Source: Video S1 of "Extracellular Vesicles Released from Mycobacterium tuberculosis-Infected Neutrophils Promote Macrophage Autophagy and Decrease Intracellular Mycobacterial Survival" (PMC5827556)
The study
The authors collect extracellular vesicles (EVs) from human blood neutrophils that were left unstimulated or were stimulated with PMA, the bacterial-type peptide fMLF, or live Mycobacterium tuberculosis. They compare the physical characteristics of the EVs and test their effects on macrophages from the same donor.

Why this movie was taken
It is one of four nanoparticle tracking analysis recordings, one per condition. This one is the unstimulated condition (EV-NS), identified from the file number and caption; no label is printed in the frames. EVs were concentrated from the neutrophil supernatant (30 min condition) by sequential centrifugation and ultracentrifugation, resuspended in 0.2 µm-filtered PBS, and recorded on a NanoSight NS300. No cells are in view: the bright spots on the grey background are particles in suspension, seen by the light they scatter. No specific marker is described for this recording. Single panel, about 10 s in 240 frames; no scale bar or clock.

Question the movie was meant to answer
How many particles are in suspension in this preparation, and how do they move?

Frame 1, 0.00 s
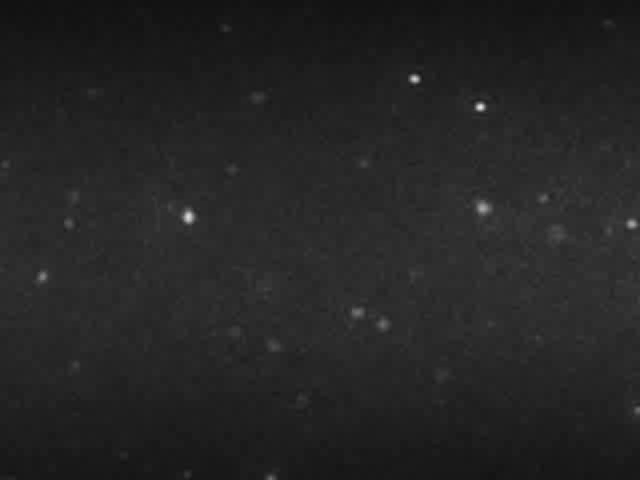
Human neutrophils shed membrane-bound vesicles even without a stimulus. In other work, some bud directly from the plasma membrane and others leave when multivesicular endosomes fuse with it, carrying lipids, granule proteins and other cargo that macrophages can sense or take up. Here the cells are gone, and what remains is the particulate fraction that resting neutrophils left in their supernatant, concentrated and suspended in PBS. These vesicles have no motor, so water molecules striking them should drive a random walk, with smaller particles diffusing faster. Tracking that walk gives hydrodynamic size, and counting particles in the illuminated volume gives concentration, the baseline for the three stimulated conditions.

At the outset the suspension is sparse and dispersed: roughly two to three dozen particles are distinguishable, mostly well separated, with no large clumps. A few scatter strongly while most are faint, which suggests a mixed population, since scattering rises steeply with size. Depth also matters, because broad, dim spots are probably particles out of focus, so brightness alone cannot rank them by size. Scatter also cannot separate vesicles from co-pelleted protein aggregates or membrane debris, and a single frame says nothing yet about motion.

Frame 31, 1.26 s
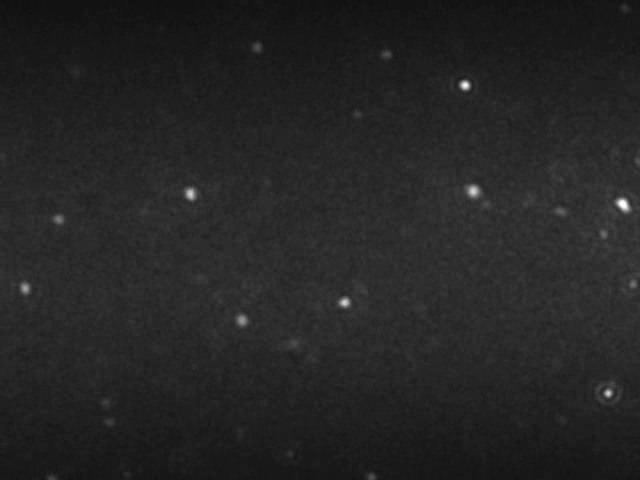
Water molecules are jostling the vesicles from every side, so the particles follow irregular paths that keep changing direction, as the random walk predicted. One strong scatterer first slips sideways and then reverses, while its neighbours jitter on different courses. On top of this, most trackable particles end up displaced upward in the frame and, about half as fast, toward one side. Such shared movement is probably a slow flow of the PBS, from convection or residual motion in the chamber, and must be subtracted before diffusion is converted to size.

Several particles brighten and dim within fractions of a second. The clearest is a large particle surrounded by diffraction rings that enters near the lower corner. It swings between bright and barely visible, yet its rings return at nearly the same size. Ring size tracks distance from focus, so rotation of an irregular body in the beam explains it better than movement in depth. At the edge of the field, two bright particles enter close together and travel as a pair until they nearly merge. They may be a loose aggregate, or separate vesicles overlapping in projection; their brief shared path cannot show that they are attached.

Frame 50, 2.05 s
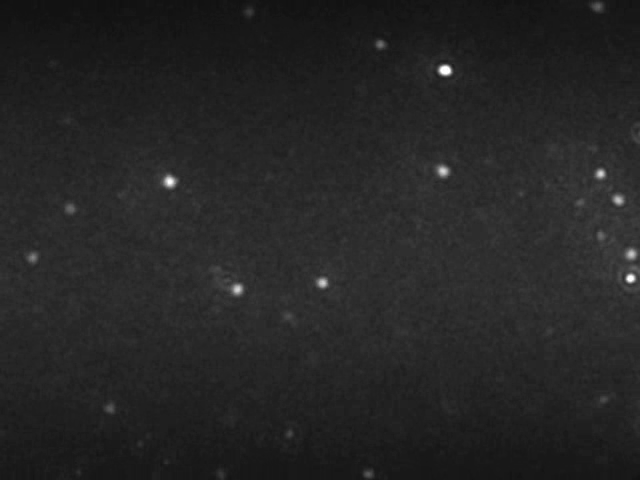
Diffusion now separates the two strong scatterers that had nearly merged, showing that they were not a rigid aggregate. They part into distinct spots, close part of the gap, then spread again, as independent vesicles meeting in projection would do. Slow flow still carries most trackable particles upward and toward the same side as before. A few step the opposite way, which random steps alone can explain: over so short a time each particle's random walk is about as large as the shared drift.

Several particles also change brightness sharply within about a tenth of a second. The strong scatterer near the top repeatedly dims and recovers while staying compact, which favours tumbling of a nonspherical vesicle or small aggregate over defocus alone. The large ringed particle low in the field does the same on a larger scale. It drops from intense to faint in as little as one frame and is faint again at the end, but its ring keeps nearly the same size whenever it can be seen, so it too probably tumbles at a roughly constant depth. Such fading, plus entry at the edge, changes which particles are countable without any being made or destroyed.

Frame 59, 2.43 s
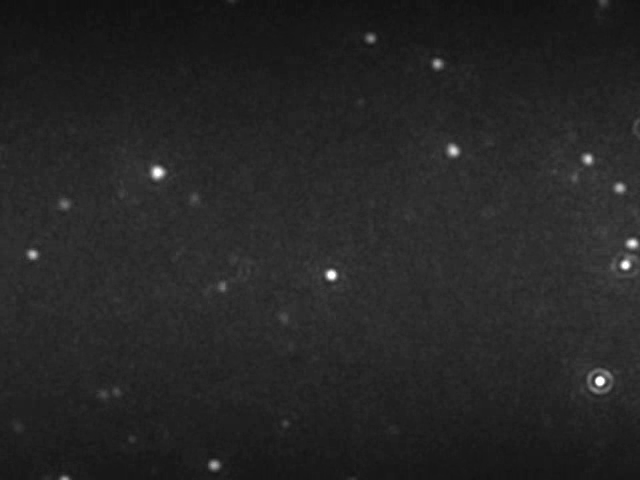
Tumbling now looks like the main reason why the strongest scatterers flicker. A second, lower pair has gathered at the side edge, beneath the two that parted. Its lower member collapses to a faint spot within one frame, recovers its full ringed brightness, fades and flares again, all with little net displacement. Its partner stays much steadier, so neither lamp variation nor shared flow explains this. A nonspherical vesicle, aggregate or debris particle rotating in the beam probably does. Rotation slows steeply with size, so swings over about a tenth of a second or less would suit a particle several hundred nanometres across, although depth motion may contribute.

The large ringed particle below them behaves alike: it flares from faint to intensely ringed, dims and brightens again, its ring little changed.

Meanwhile most trackable vesicles still drift upward while diverging sideways, as diffusion superimposed on slow flow would produce. Nothing suggests sustained aggregation or a change in concentration.

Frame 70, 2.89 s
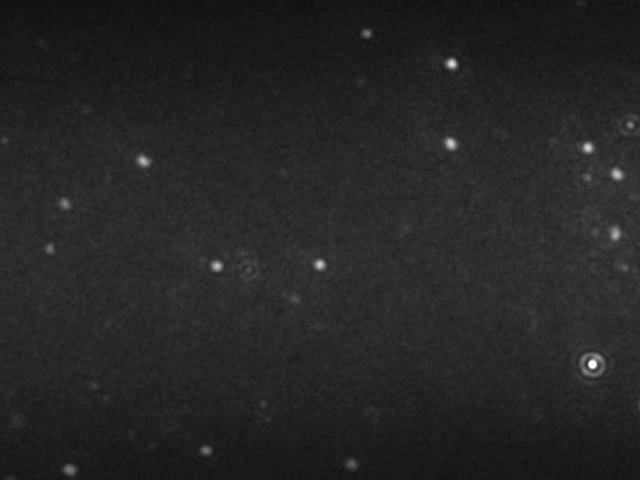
Rotation, rather than depth, still best explains the flashing of the large ringed particle near the edge. It fades, returns to full brightness about a quarter of a second after the previous frame, dims again and has flared by the current frame, yet its ring keeps nearly the same diameter. The particle therefore probably stays at nearly one depth while an asymmetric body tumbles in the beam, perhaps an aggregate or debris rather than a single small vesicle. It also rises about twice as far as the shared drift alone would carry it, so its own random walk is still visible.

The lower edge pair separates: the upper member moves sideways and upward, while the lower, after fading and briefly recovering, hardly rises. Most others still drift upward, but their sideways steps differ in direction and a few barely move, as diffusion superimposed on flow predicts. One particle enters fully at the lower edge and a ringed one at the side, so the countable set turns over without implying a change in concentration.

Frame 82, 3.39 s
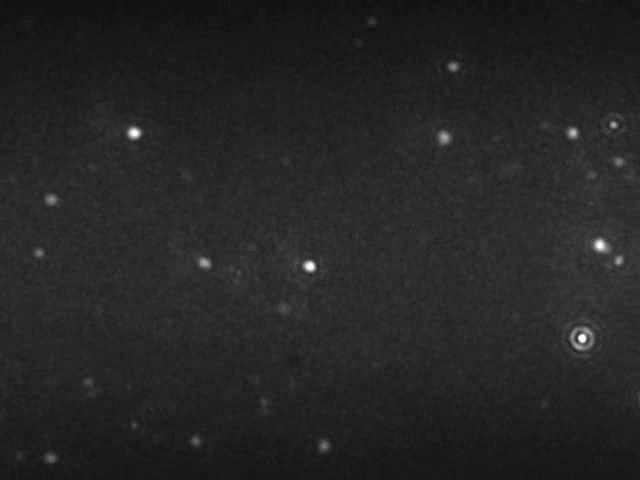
Two vesicles, or a vesicle and a smaller particle, meet near the crowded edge. A faint particle beside a stronger one closes in until they touch, and for about a third of a second they appear as one elongated spot that dims, blurs and then recovers. The long axis hardly turns, but the fainter lobe first lies on one side and at the end on the other. The weaker particle may have passed across the stronger, or a loosely joined doublet may have rotated, so this is not yet evidence of aggregation.

The large ringed particle dips to a faint spot and returns within a tenth of a second at nearly constant ring diameter, again supporting tumbling. A particle near the lower edge also flashes repeatedly.

Most particles keep the shared drift, sideways away from the crowded edge and upward, while several hardly rise and the doublet sinks slightly. Those exceptions are no larger than random steps would produce over half a second, so the flow itself need not have changed. The countable population is otherwise steady.

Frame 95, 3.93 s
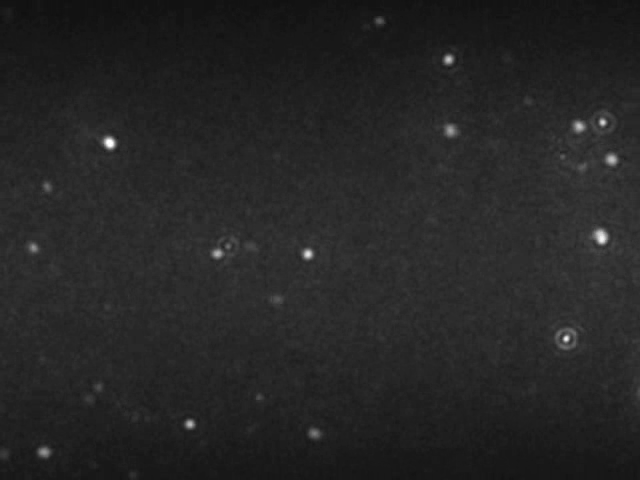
Independent diffusion now best explains the touching pair near the crowded edge. The weaker particle emerges as a separate faint spot beside its stronger partner after about 0.3 s, favouring a passing encounter over a bound doublet. The stronger vesicle then gains a new overlapping neighbour: the particle just below it flares, fades and flares again, then closes the gap until the two appear as one lobed bright spot. Given the earlier separations, this is probably another projected encounter, though brief sticking remains possible.

The large ringed particle nearly vanishes or dims four times, mostly for only one or two frames, with little change in ring size while drifting sideways, again fitting an asymmetric tumbling body. Its ring is slightly narrower than at about 2.4 s, so it also seems to be moving in depth, but far more slowly than it flickers. A particle near the lower edge flashes too, so single-frame intensity remains a poor proxy for vesicle size.

Most trackable particles rise while their sideways steps diverge, and the strong scatterer at upper left sinks, as a random walk on the slow drift allows. The sparse population otherwise shows no sustained clumping.

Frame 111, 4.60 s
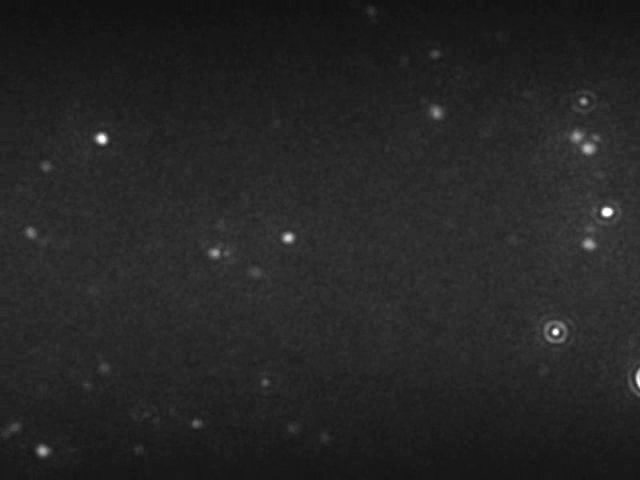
Independent diffusion has pulled apart the overlapping pair near the crowded edge, so this too was probably a passing encounter rather than aggregation. The merged spot becomes a three-lobed cluster, then resolves after about a third of a second into two particles that keep separating. They flicker out of step: the upper one almost vanishes while the lower stays bright, then flares as the lower dims. Shared illumination cannot explain that, but separate tumbling can. Just above, two other vesicles and a fainter particle now crowd together, so a new encounter is beginning.

The large ringed particle stays faint for about 0.15 s, recovers, then remains visible with varying brightness. Its ring keeps the same diameter throughout, so its depth is steady here and tumbling alone can explain the changes. An even stronger scatterer flickers into view at the side edge, probably an aggregate or debris.

Most particles again rise and shift sideways together, though a few low in the field step the opposite way, consistent with diffusion on slow flow.

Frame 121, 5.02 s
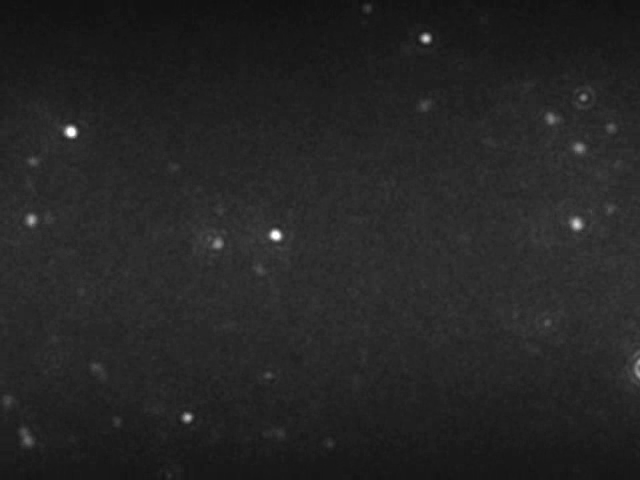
Random diffusion has dispersed the three particles that were crowding together near the side edge, so the encounter I thought was beginning did not become a clump. The upper one steps away toward mid-field, the faint one moves the other way, and the third shifts only slightly. In mid-field, a ringed particle crosses a compact one until they overlap; their different focus suggests different depths, so this is probably overlap in projection rather than contact.

The strongest scatterers keep flickering out of step. The large ringed particle nearly vanishes, recovers and fades again, its ring little changed when bright, while the upper of the recently separated pair flares near mid-interval and then dims. Both move little, as large tumbling bodies would. The upper-left scatterer also flickers, yet travels much farther, mostly late in the interval. Flicker is therefore only a loose guide to size, though a random walk can also take one particle far by chance. Most others still drift upward and sideways, with no sustained aggregation.

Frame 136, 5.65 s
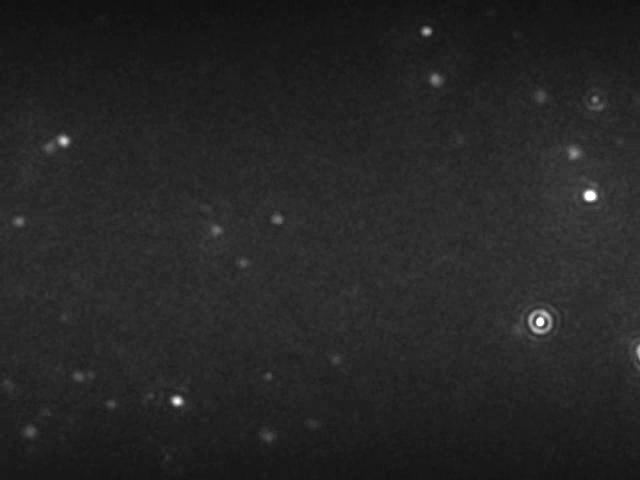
Independent diffusion brings another group of vesicles together near the side edge. The strong scatterer there dims, two fainter particles line up beside it as a short chain, and the group then folds into a triangle. One member flares, the whole group fades, and a single intense spot with a faint neighbour remains. A rigid aggregate would keep its spacing, so this is probably another projected encounter. With the members so close, I cannot tell which one now shines or whether any have stuck.

At upper left, a faint particle closes on the strong scatterer within about a third of a second and stays beside it to the end, so brief adhesion is possible but unproven.

The large ringed particle rebounds from almost invisible to intense in under a tenth of a second, then cycles twice more. Its bright rings return at similar diameter and it barely moves, which strengthens the tumbling interpretation. Most others, including the mid-field scatterers and the one at the side edge, still rise on the slow flow.

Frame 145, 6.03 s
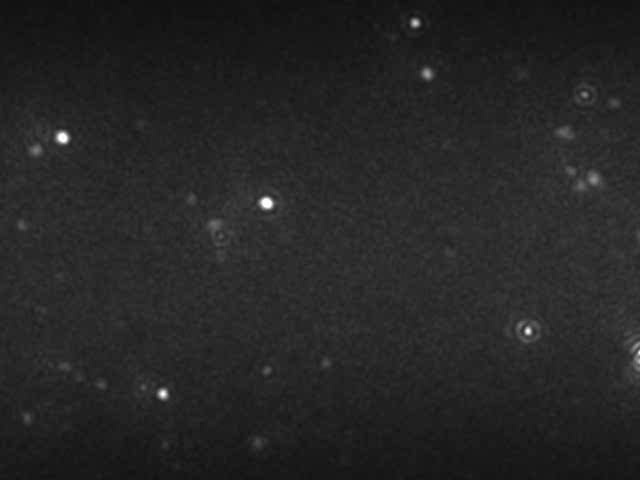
Random diffusion breaks up the group near the side edge, so its members had not stuck together. The bright spot fades into a loose cluster, flares again with a faint neighbour on one side, then with a neighbour on the opposite side, and finally opens into three distinct spots. This rearrangement argues against a rigid aggregate. At upper left, the faint particle also backs away from the strong scatterer, weakening the brief adhesion I had considered.

The large ringed particle drops from intense to faint in under a tenth of a second, stays dim for at least 0.15 s, then partly recovers with a ring of similar diameter. That still fits tumbling. Its brightness in one frame hardly predicts the next, so it probably turns within a frame, and a dim run this long can occur by chance. It now drifts sideways and downward by about a ring's width, so "barely moves" no longer holds. A compact mid-field scatterer does the reverse, flaring almost at once and staying mostly bright.

Most particles share the sideways and upward drift, the sideways part being stronger than usual over this interval. Only a few sink slightly, no more than random steps would allow.

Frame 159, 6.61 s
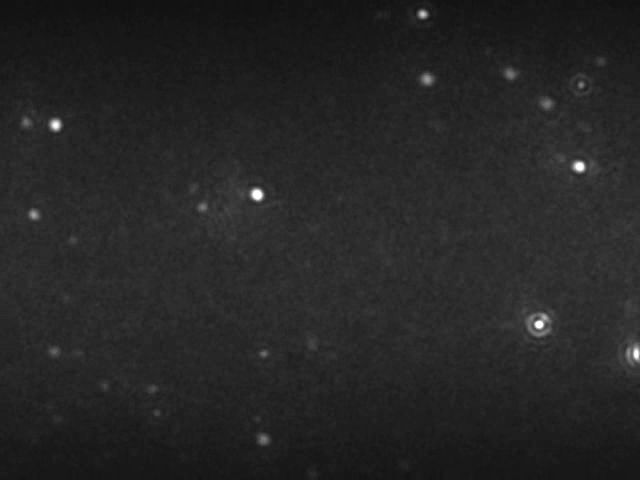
Rotation and depth diffusion now show different signatures. Near the side edge, one compact member of the loose trio flares, dims and flares again within about 0.2 s, then ends as the dominant spot. Meanwhile it passes from below its fainter neighbour to beside it, then overlaps it. That identifies a likely source of the earlier flashes: one tumbling asymmetric particle among steadier, dimmer ones, still with no proof of attachment. By contrast, a faint, blurred particle above the trio sharpens and brightens gradually over about half a second, as a vesicle diffusing toward the focal plane would. Another between them flickers instead.

The large ringed particle stays bright for about 0.2 s, fades for at least 0.1 s and rebounds at similar ring diameter. It moves toward the side edge and slightly upward while most others rise the opposite way sideways, which is within the range of its own random walk. The low scatterer flickers repeatedly and ends barely visible, so a single-frame count would undercount the particles present.

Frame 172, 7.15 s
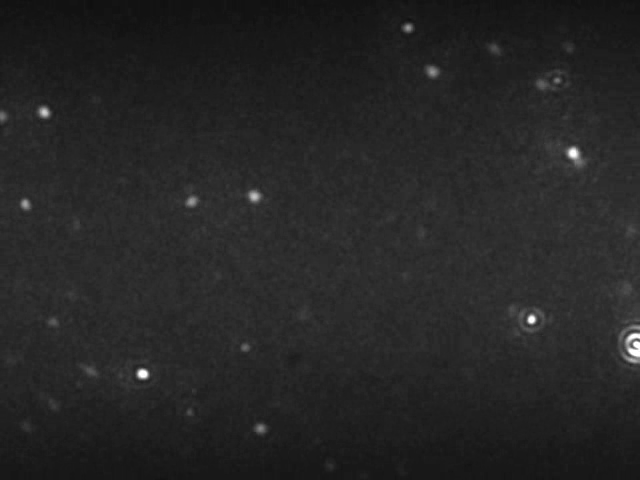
Tumbling now shows most clearly in the strongest scatterer, which still straddles the side edge. It swells to near-saturation within about a tenth of a second, then its rings break into uneven arcs and re-form, as light from several parts of an irregular, rotating body would do. It is probably an aggregate or debris, although depth motion may also change its rings. The nearby ringed particle fades for over a tenth of a second and recovers at similar ring diameter. It now follows the shared drift, so its earlier opposite path was probably a random excursion.

The loose trio above opens into an evenly spaced chain, then two members fold together and one flares, again unlike a rigid clump. Beside the mid-field scatterer, two faint particles become one spot, which could be overlap or brief sticking. The low scatterer, nearly lost before, flares repeatedly, confirming that it had only dimmed. Most particles still rise and shift sideways, but the topmost sinks.

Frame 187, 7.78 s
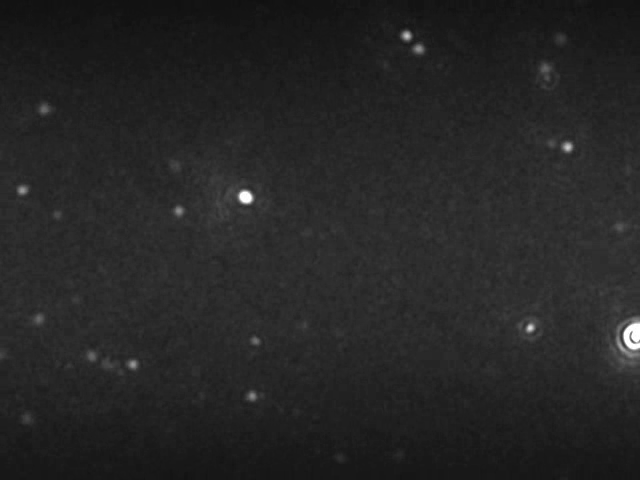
Depth and rotation again change the light on different timescales. The strong scatterer at upper left begins a slow fade, losing about half its brightness over the last third of a second while hardly moving, as a particle drifting out of the best-lit focal depth might. The mid-field scatterer does the opposite, brightening within about 0.1 s and then staying intense for roughly half a second with little net displacement; one favoured orientation is a possible but unproven cause. Meanwhile the low scatterer dims over about 0.3 s and only partly recovers. The large ringed particle keeps cycling, its ring still similar in size, but late on it sinks while many others rise. The brightest member of the loose trio drops to a faint double spot, then flares again.

Translational diffusion is just as independent. The two topmost vesicles close from well apart to near neighbours, one sinking as the other rises, without merging. Beside the mid-field scatterer, where two faint particles had become one spot, two separate spots now appear, favouring a passing overlap over lasting adhesion. The small vesicle at the upper-left edge becomes visible and then disappears, through drift or defocus. The upward and sideways drift continues, with no sustained aggregation.

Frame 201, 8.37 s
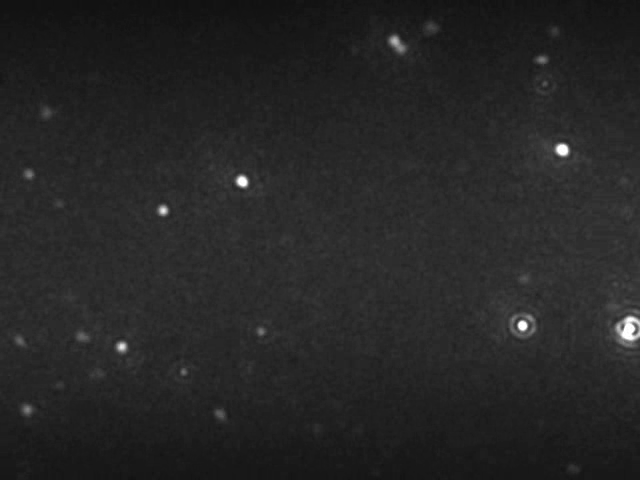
Near the side edge, one member of the loose trio keeps tumbling: the particle on the edge side flares repeatedly, and between flares it shrinks to a dim spot beside a fainter neighbour. While both are visible, the two keep nearly the same spacing and orientation for about half a second. My case against attachment is therefore weaker for this pair, although glare hides the neighbour in the last flare and chance proximity remains possible.

The large ringed particle stays bright for about 0.2 s, dips and recovers, nearly vanishes, then rebounds within a tenth of a second at similar ring diameter, as tumbling predicts. The upper-left scatterer fades further, to about a fifth of its usual brightness, and stays weak; so long a change fits slow movement in depth better than rotation. The edge scatterer's inner rings keep rearranging, and the mid-field scatterer's long bright phase ends as it dims and partly recovers.

The topmost vesicles now touch or overlap, whereas a ringed particle and its compact neighbour separate vertically. Just over half of the particles rise, and one low in the field sinks while moving far sideways, as random steps on a slow drift allow.

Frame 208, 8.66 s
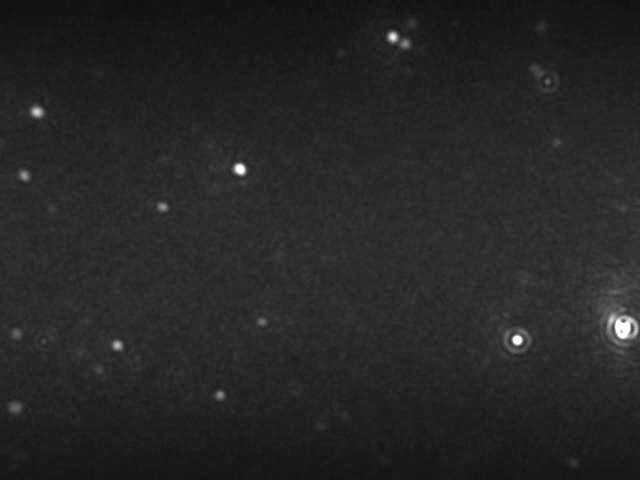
Rotation now accounts for the fastest changes. The flashing trio member near the side edge drops from intense to faint within a frame, flares again about 0.13 s and 0.25 s later, then ends faint. Its fainter neighbour, when visible, stays on the same side at roughly similar spacing while their axis tilts modestly. That keeps a loosely attached doublet possible, without proving it.

At the top of the field, the two overlapping vesicles stay fused in projection for about a quarter of a second, with the elongated spot changing orientation, then resolve into two, which favours an encounter over stable adhesion. At upper left, the strong scatterer that had faded brightens progressively back toward its former level, probably by diffusing back into the best-lit depth.

The large ringed particle dims briefly and recovers, its ring nearly unchanged, but sinks by well over half a ring's width while the mid-field and several low particles rise. The edge scatterer at the same height does not sink with it, so local flow is unlikely; a run of random steps is enough. The edge scatterer drifts farther into view, its inner arcs still rearranging.

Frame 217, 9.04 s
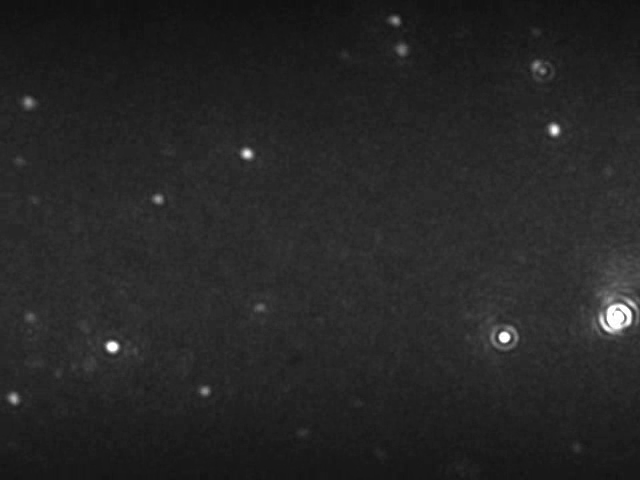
Brownian motion keeps separating the vesicles that met at the top of the field. The upper one climbs while the lower sinks slightly, roughly doubling their spacing, so they had not stuck stably. Near the side edge, a compact particle brightens, drops out of sight, then reappears overlapping its ringed neighbour, which has approached it. Their different focus suggests overlap in depth rather than contact.

The edge scatterer, now fully in view, changes from a narrow wedge to a patchy spot, then to broken spiral arcs, as an irregular tumbling aggregate or debris particle would. The flashing trio member flares within about 0.1 s, dims abruptly and partly recovers; its neighbour is no longer distinct, leaving the doublet unproven. The low scatterer flashes briefly, fades, then stays bright.

The large ringed particle stops sinking, rises slightly and follows the shared sideways drift, as a random walk would allow. Most others rise, although the mid-field scatterer steps sideways against them. Nothing indicates sustained aggregation.

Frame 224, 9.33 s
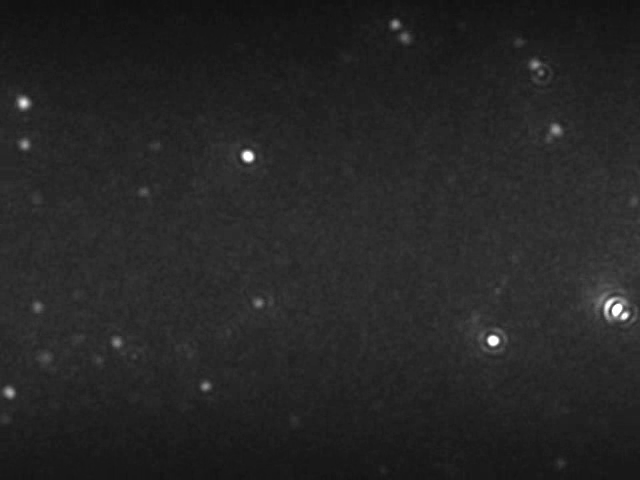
Rotational diffusion turns the edge scatterer through several optical profiles. It begins as a nearly closed ring, becomes patchy, then resolves into one large and one small lobe beside an arc. Unequal scattering parts in a tumbling aggregate or debris particle would do this, though interference prevents reading the lobes as its true shape. The large ringed particle again dims for a single frame and recovers at similar diameter, and the mid-field scatterer ends with an equally abrupt flare.

The flashing trio member stays intense for at least 0.1 s, then collapses, uncovering a close, faint neighbour whose axis differs between successive frames. Its return keeps a loose doublet possible, but such quick reorientation fits independent particles as well.

The topmost vesicles approach again, roughly halving their spacing. I had read their parting as lasting separation, but a random walk can bring neighbours back, so weak association also remains possible. Most others still rise, while one near the lower edge sinks. The suspension remains sparse, with no sustained clumping.

